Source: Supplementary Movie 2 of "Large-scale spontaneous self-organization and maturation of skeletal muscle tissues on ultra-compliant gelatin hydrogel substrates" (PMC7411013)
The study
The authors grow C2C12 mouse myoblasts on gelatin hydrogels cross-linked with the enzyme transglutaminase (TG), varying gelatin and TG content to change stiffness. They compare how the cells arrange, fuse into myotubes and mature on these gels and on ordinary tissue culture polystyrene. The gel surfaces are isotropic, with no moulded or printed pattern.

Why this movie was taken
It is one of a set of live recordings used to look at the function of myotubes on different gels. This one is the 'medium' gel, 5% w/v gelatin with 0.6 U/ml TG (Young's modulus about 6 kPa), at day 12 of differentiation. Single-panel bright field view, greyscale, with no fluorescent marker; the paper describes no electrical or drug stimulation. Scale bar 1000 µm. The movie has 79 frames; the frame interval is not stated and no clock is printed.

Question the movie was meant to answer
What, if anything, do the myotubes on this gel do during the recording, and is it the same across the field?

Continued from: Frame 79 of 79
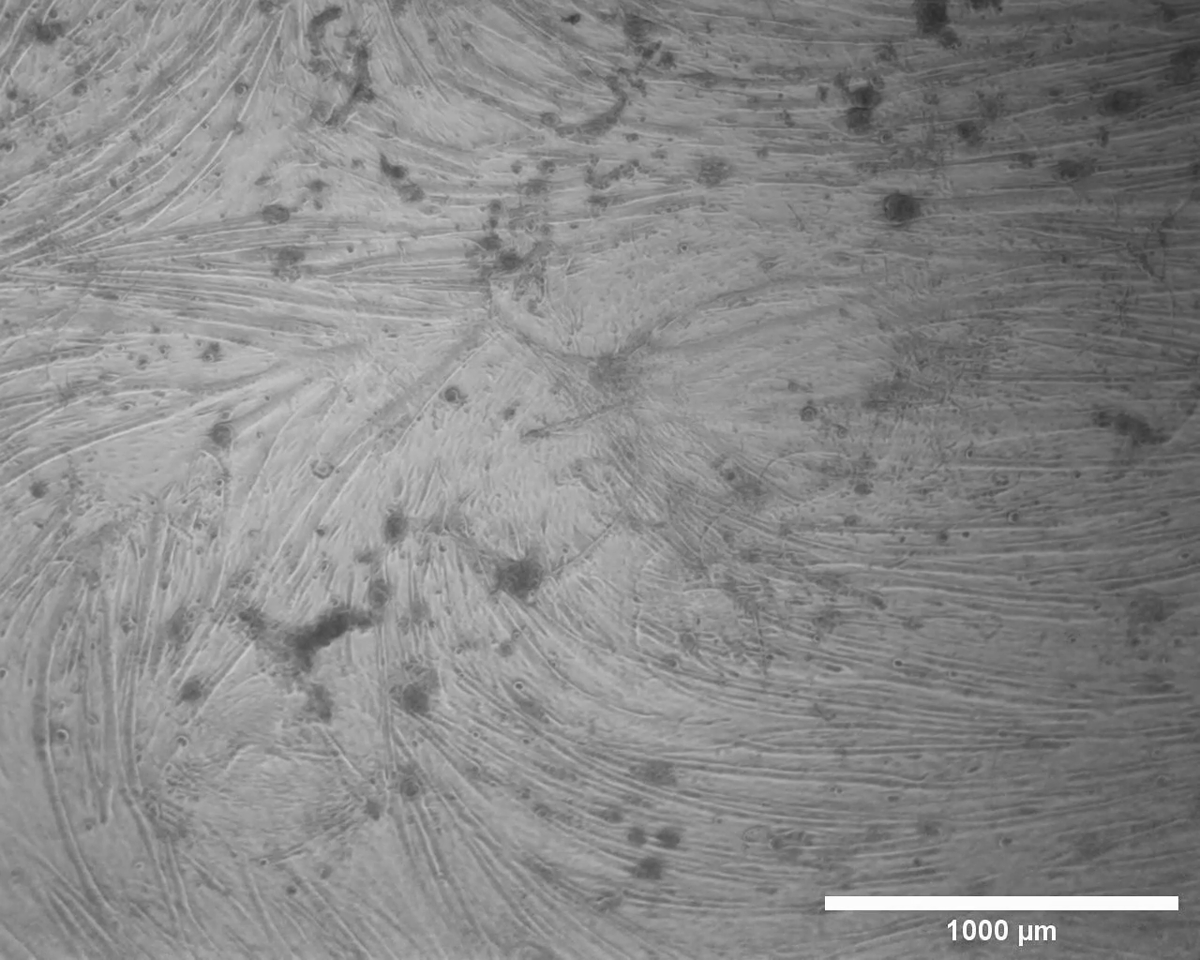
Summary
C2C12 myoblasts have fused into long, locally aligned myotubes on an unpatterned soft gel. Myotubes in general shorten when depolarisation releases stored calcium and myosin pulls on actin; here only the mechanical result is visible, in moving cell clumps and a central knot. Four regions move separately. The central myotubes and neighbouring straight bundles contracted at frames 13–14, pulling the knot about 140 µm, and relaxed over the next three or four frames; they twitched again from frame 19 to about 24–26 and, after about 30 frames of rest, at 59–63. The lower curved bundles twitched three times, around frames 18–21, 37–40 and 71–74, each time closing a gap of 800 µm by about 6%. The upper curved bundles twitched once, around frames 42–46. Myotubes at or beyond the far lower edge of the view gave small pulls of about 15–20 µm near frames 3, 25, 36, 47, 58 and 69, and another at frame 14 that is overlaid by the first central twitch: one about every eleven frames. Every movement reversed, and by frame 79 the tissue had returned to its starting arrangement. Times in seconds are unknown.

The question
The myotubes contract and relax repeatedly without any described stimulus, and not uniformly across the field. The movie answers both parts clearly at the level of regions, but only partly at the level of cells. The central group gives the strongest evidence (frames 13–16, 19–23 and 59–62), with both ends of the active stretch moving inward, by about 14% at peak, and then back. The upper twitch, the lower twitches and most far lower pulls occur while the knot stays put, so regions fire separately. The fan mostly seems to be dragged. The far lower source is inferred from a displacement that fades away from the edge of the view. Individual active myotubes, calcium and electrical activity cannot be seen, and beat rate in seconds cannot be given. This single gel cannot show an effect of stiffness.

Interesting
First, the far lower group beats with a nearly constant interval while the central and lower groups do not. Its myotubes may depolarise rhythmically by themselves, as pacemaker cells do. I am fairly sure of the rhythm, with seven beats, but not of its source; a wider view with calcium or voltage imaging would show which cells lead. An outside rhythm seems unlikely, since the rest of the field barely moves.

Second, the three central twitches have similar size (about 137–139 µm at the knot) despite rests of very different length, and the three lower twitches also match one another. Each group may be recruited all-or-none. I am moderately sure, with only three events in each; calcium imaging could show whether the same cells fire each time.

Third, regions may sometimes trigger one another. Two lower twitches (37 and 71) began one or two frames after a far lower pull, and central twitches began just after a lower twitch (18) or a far lower pull (58). But the pulls at frames 3, 25 and 47 were followed by no large twitch nearby, so coincidence is plausible and my confidence is low. Pulling one region with a micropipette, with and without a blocker of stretch-activated channels, would test this; voltage imaging could follow spread.

